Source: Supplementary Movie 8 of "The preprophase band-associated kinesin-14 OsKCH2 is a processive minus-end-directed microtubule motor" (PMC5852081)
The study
The authors purify fragments of OsKCH2, a plant kinesin with a motor domain flanked by two predicted coiled-coils (CC1 and CC2), from E. coli and use TIRF microscopy to test how they behave with microtubules in vitro.

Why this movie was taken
It is an ensemble microtubule gliding assay of GFP-OsKCH2(289-720), a fragment that keeps CC1 and the motor domain but lacks CC2. There are no cells. Many motors are anchored on a coverslip through anti-His antibody, and free, taxol-stabilized microtubules are added with 1 mM ATP at room temperature. Red is TMR-labelled tubulin; each microtubule is polarity-marked, with a dim body and a brightly labelled plus end. The GFP-tagged motors are not shown. Single panel, 1 frame per 5 s for 5 min; the printed clock (min:sec) runs from 00:00 to 05:00. Scale bar 5 µm.

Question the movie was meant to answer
Do the microtubules move on a surface coated with this fragment, and if so, in which direction relative to their bright ends and how steadily?

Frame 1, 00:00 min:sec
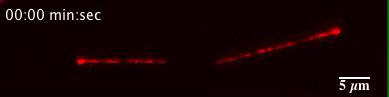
Two taxol-stabilized microtubules lie on a lawn of GFP-OsKCH2(289-720) motors, which are tethered to the coverslip by antibody and not shown here. Each filament is a polar track of tubulin, and its densely TMR-labelled cap marks the plus end. Taxol blocks growth and shrinkage, so any displacement should come from the motors or from drift.

In such an assay, anchored kinesins bind the filament, hydrolyse ATP and push the track opposite to the direction they would walk. Most kinesin-14s studied elsewhere step toward the minus end, which would drive a microtubule with its bright plus end leading; a plus-end-directed motor would make the dim end lead. The assay also tests whether CC1 and the motor domain, without CC2, are enough for teams of motors to sustain movement, although it cannot show whether a single motor is processive.

At time zero the two filaments, roughly 14 and 20 µm long, are sharp and nearly straight along their whole lengths, so they are held close to the surface, presumably by many motors. Their plus ends point away from each other. This is a useful internal control: polarity-driven gliding would carry them apart or together, whereas flow or stage drift would shift both the same way. One frame cannot yet show motion.

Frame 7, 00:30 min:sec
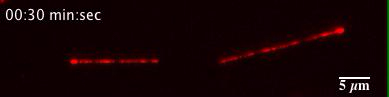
The anchored OsKCH2(289-720) motors are pushing both microtubules with their plus ends leading, which means the motors themselves step toward the minus end. The two filaments glide apart, each toward its own bright cap, so flow or stage drift shared by both cannot explain the motion. In each, the dim end follows by about the same distance as the cap, and the tubulin speckles travel along with it. The whole lattice is therefore being translocated, rather than growing at one end and shrinking at the other.

The shorter microtubule advances steadily, about 1.1–1.2 µm in 30 s (near 40 nm/s), with no clear pause or reversal. The longer one covers about half that, and its small steps are close to measurement error. Its motors may be slowed by inactive or tightly bound neighbours acting as brakes, though slight drift could also account for part of the difference. So far, teams of this fragment sustain directional gliding without CC2.

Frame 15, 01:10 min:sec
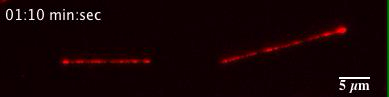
The motor lawn keeps translocating both microtubules plus end first, so the tethered OsKCH2(289-720) motors are still stepping toward the minus end. The shorter filament advances another 1.4 µm in 40 s (about 35 nm/s), close to its earlier rate, with no resolved stop or reversal. Its dim end keeps pace and its length stays near 14 µm, so the weaker cap late in the interval probably reflects bleaching or a focus change rather than tubulin loss.

The longer microtubule has slowed further, creeping only about 0.3 µm toward its plus end, with individual steps too small to resolve. Its length offers more motor-binding sites, so too few motors is a less obvious explanation than a few inactive or tightly bound ones resisting the active team. Its straightness does not reveal where such drag might act, and slight drift could still exaggerate the speed difference. Direction is therefore the same for both tracks, but speed is not.

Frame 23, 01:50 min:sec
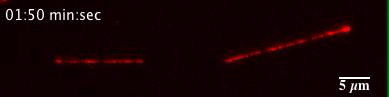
The tethered motors keep pushing both microtubules plus end first, but their speeds have moved closer together. The shorter filament gains about 1.1 µm in 40 s (near 27 nm/s). It is slower in the first half, about 20-24 nm/s, then returns to about 32 nm/s without a resolved stop or reversal. The longer one covers roughly 0.7 µm (about 17 nm/s), at least double its previous advance, so its earlier slowdown was not a progressive stall. In both, the dim end keeps pace with the cap.

Brakes that come and go, such as tightly bound motors eventually letting go, could produce this variation. Shared drift, the alternative I kept open, now looks unlikely. The longer filament gains more speed than the shorter one loses, which drift cannot do. The two tracks also lie about 15° apart, so a drift large enough to explain the speed gap since the start would have carried the longer one sideways by about 0.3 µm, and it has kept to its axis within about 0.03 µm. The opposite, plus-end-leading motion needs minus-end-directed stepping, and CC1 plus the motor domain still sustain it.

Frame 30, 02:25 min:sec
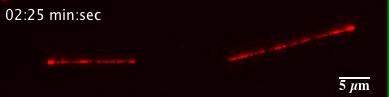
The tethered OsKCH2 motors keep driving both microtubules plus end first. The shorter filament moves about 1.2 µm in 35 s (roughly 35 nm/s), back near its earlier pace, with no resolved stop or reversal. The longer one holds its recovered speed, gaining about 0.7 µm (near 20 nm/s). Both stay straight, their dim ends following their caps.

Both filaments now do well at once: they separate at about 55 nm/s, up from 44 nm/s, and shared drift cannot change that rate. The difference is only a few times the measurement error, but it points to real variation in motor output, perhaps as resisting motors let go.

The shorter filament's cap, dim at the start, brightens again as it advances. Bleaching, which I suggested earlier, would not reverse, so focus or a tip fluctuating in height before motors capture it is likelier.

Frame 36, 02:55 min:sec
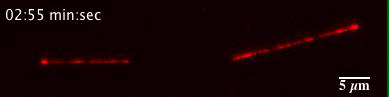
The tethered OsKCH2 motors have settled into nearly constant output, still pushing both microtubules plus end first. The shorter filament glides about 1.0-1.1 µm in 30 s (roughly 35 nm/s), perhaps slightly faster in the first half, with no resolved stop or reversal. The longer one gains about 0.6 µm (near 21 nm/s), matching its previous pace, and both dim ends keep up with their caps.

The filaments separate at about 55 nm/s, as before. The difference in speed between them persists, and it belongs to the filaments rather than to the stage: a constant drift of about 7-9 nm/s along the shorter track would by now have displaced the inclined longer one sideways by about 0.3-0.4 µm, whereas both have shifted sideways by well under 0.1 µm. Unequal motor drag is therefore the likelier explanation, although the motors bound to each filament are not visible.

Each microtubule advances along its own axis without swivelling, as expected if several motors hold it; a filament held by one motor often pivots. Steady gliding therefore reflects teamwork and does not establish single-motor processivity.

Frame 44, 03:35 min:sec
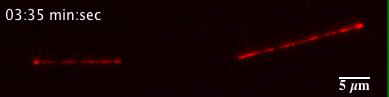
The tethered OsKCH2 motors still push both microtubules plus end first, but their nearly constant output did not last: the longer filament first slows and then picks up. It advances about 0.4 µm in the first 25 s (near 15 nm/s), then another 0.4 µm in the final 15 s (near 27 nm/s), its cap and body moving together. The shorter filament keeps gliding throughout, gaining about 1.2 µm (roughly 31 nm/s) without a resolved stop.

A drift carrying the longer filament forward would have held the shorter one back, yet the shorter one, if anything, also speeds up slightly. Their separation rate rises from roughly 45 to 60 nm/s, which favours a real change in motor output, although the faster phase spans only a few frames and is little above the longer filament's earlier pace. A tightly bound or inactive motor may have held the filament back and then let go. That would suggest intermittent drag, rather than an intrinsically slower track.

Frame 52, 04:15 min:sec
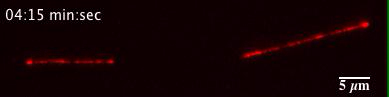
The tethered OsKCH2 motors still push both microtubules plus end first, and both teams slow and then recover. The longer filament falls back to about 18 nm/s for the first 25 s, then reaches roughly 30 nm/s. This fits drag that comes and goes, so last time's apparent release did not free the filament for good. The shorter one covers about 1.0-1.1 µm in 40 s, slower at first (about 20-23 nm/s, with barely resolved progress for some 10 s around 03:50) and then near 33-37 nm/s, without a clear stop. Dim ends follow caps in both.

Because the filaments point apart, shared drift cannot slow and then speed up both. Their separation rate rises from about 40 to 63 nm/s. Independent motor teams may have coincided by chance; a shared cause, such as changing local conditions, is also possible. Both microtubules stay essentially straight, so neither leading end shows the bending expected if it were held while motors behind kept pushing.

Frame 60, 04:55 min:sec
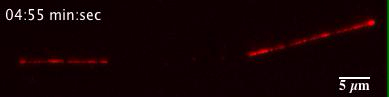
The tethered OsKCH2 motors keep pushing both microtubules plus end first, and the two filaments now move at nearly the same average speed. Each gains about 1.0 µm in 40 s (near 25 nm/s), the longer one's best sustained run so far. Both move fast for the first 15 s, the shorter near 35 nm/s and the longer near 30 nm/s, and both then slow to about 20 nm/s without a resolved stop. Dim ends follow caps.

The speed gap was therefore not fixed, which argues against an intrinsically slower track and for drag that changes as motors bind and release. The two teams have now slowed, recovered and slowed again together, so a cause acting on both, which I raised last time, deserves more weight, though two filaments could still coincide by chance.

Over nearly five minutes neither filament visibly reverses: CC1 plus the motor domain sustain minus-end-directed team motility without CC2, at variable speed.

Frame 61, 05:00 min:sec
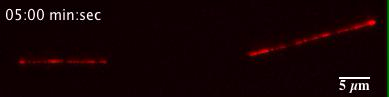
The tethered OsKCH2 motors are still pushing both microtubules plus end first as the recording ends. Each filament moves only about 0.1 µm in these 5 s, a step close to measurement error, so it gives a direction but no reliable change in speed. Lengths have not shrunk over the recording, so the motors have carried intact lattices.

Summed over five minutes, the shorter microtubule has travelled roughly 9 µm (about 30 nm/s) and the longer one 5.8 µm (about 19 nm/s). Drift does not account for this gap: it would have moved the inclined longer filament about 0.4 µm off its axis, and it has strayed by only about 0.05 µm, as has the shorter one. Nor can drift explain their separation, averaging about 50 nm/s. CC1 plus the motor domain therefore sustain minus-end-directed team motility without CC2, continuous but uneven, probably through changing motor drag. Single-motor processivity remains untested here.

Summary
The OsKCH2(289-720) motors, anchored by antibody, bind taxol-stabilized microtubules, hydrolyse ATP and push these polar tracks opposite to their own stepping direction. Two filaments, about 14 and 21 µm long, begin at 00:00 with their plus ends pointing apart. Both are already gliding outward, plus end first, by 00:30, and continue to 05:00 without a resolved reversal. Tubulin speckles and dim ends travel with the caps, so whole lattices are transported rather than growing at one end and shrinking at the other. The shorter filament covers about 9 µm (30 nm/s), varying without a simple trend: about 36 nm/s at first, dips near 20 nm/s around 01:20 and 03:50, and about 20 nm/s again after 04:30. The longer covers 5.8 µm (19 nm/s). It creeps at about 8 nm/s from 00:30 to 01:10, moves at 15-27 nm/s afterwards, and roughly matches the shorter one after 04:15. Neither detaches or swivels, so several motors probably hold each. Changing drag from tightly bound or inactive motors is a plausible cause of the uneven speed, but the motors are not shown.

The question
The movie clearly answers whether and in which direction the microtubules move. Both move with bright ends leading, so the motors step toward the minus end. Comparing 00:00 with 01:10, 02:55 and 05:00 shows this; the opposite headings exclude flow or drift as the cause. The longer filament's polarity is clear throughout, whereas the shorter one's ends look similarly bright at 01:10 and 04:15, so its polarity rests mainly on 00:00 and 02:55. Steadiness is answered partly: motion is sustained over five minutes but uneven, and two filaments cannot give a representative speed. CC2 is dispensable for team gliding. In companion Supplementary Movie 2, where the fragment keeps CC2, four microtubules glide at about 29-33 nm/s, so the shorter filament here is about as fast. Single-motor processivity is not tested in this assay. In companion Movie 9 single molecules of this fragment show only brief or stationary binding and no long directed runs, whereas molecules that keep CC2 run for many micrometres toward the minus end in Movie 3. Sustained gliding therefore comes from the team. A tailless fragment of the fungal kinesin-14 KlpA likewise glides microtubules in teams but fails to move processively alone (PMC5216134).

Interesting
First, the speed gap is real. The filaments lie about 15° apart, and drift large enough to explain the gap would have displaced the longer one sideways by about 0.4 µm. Both stray by only about 0.05 µm, so I am fairly confident; fixed beads would confirm it.

Second, the two filaments tend to speed up and slow down together: averaged over 30 s, their speeds correlate at about 0.5-0.6 once slow trends are removed, and drift cannot do this to filaments moving apart. A shared change in local conditions, uneven frame timing or chance are all possible. My confidence in a common cause is low to moderate; many filaments tracked against beads would tell.

Third, the longer filament is slower for most of the movie. More bound motors could mean more drag, or local motor quality may differ. In companion Movie 2, filaments of different lengths move at nearly the same speed, which argues mildly against length itself. With two filaments here this is a guess; measuring speed against length and motor density, with the GFP channel shown, would separate these.

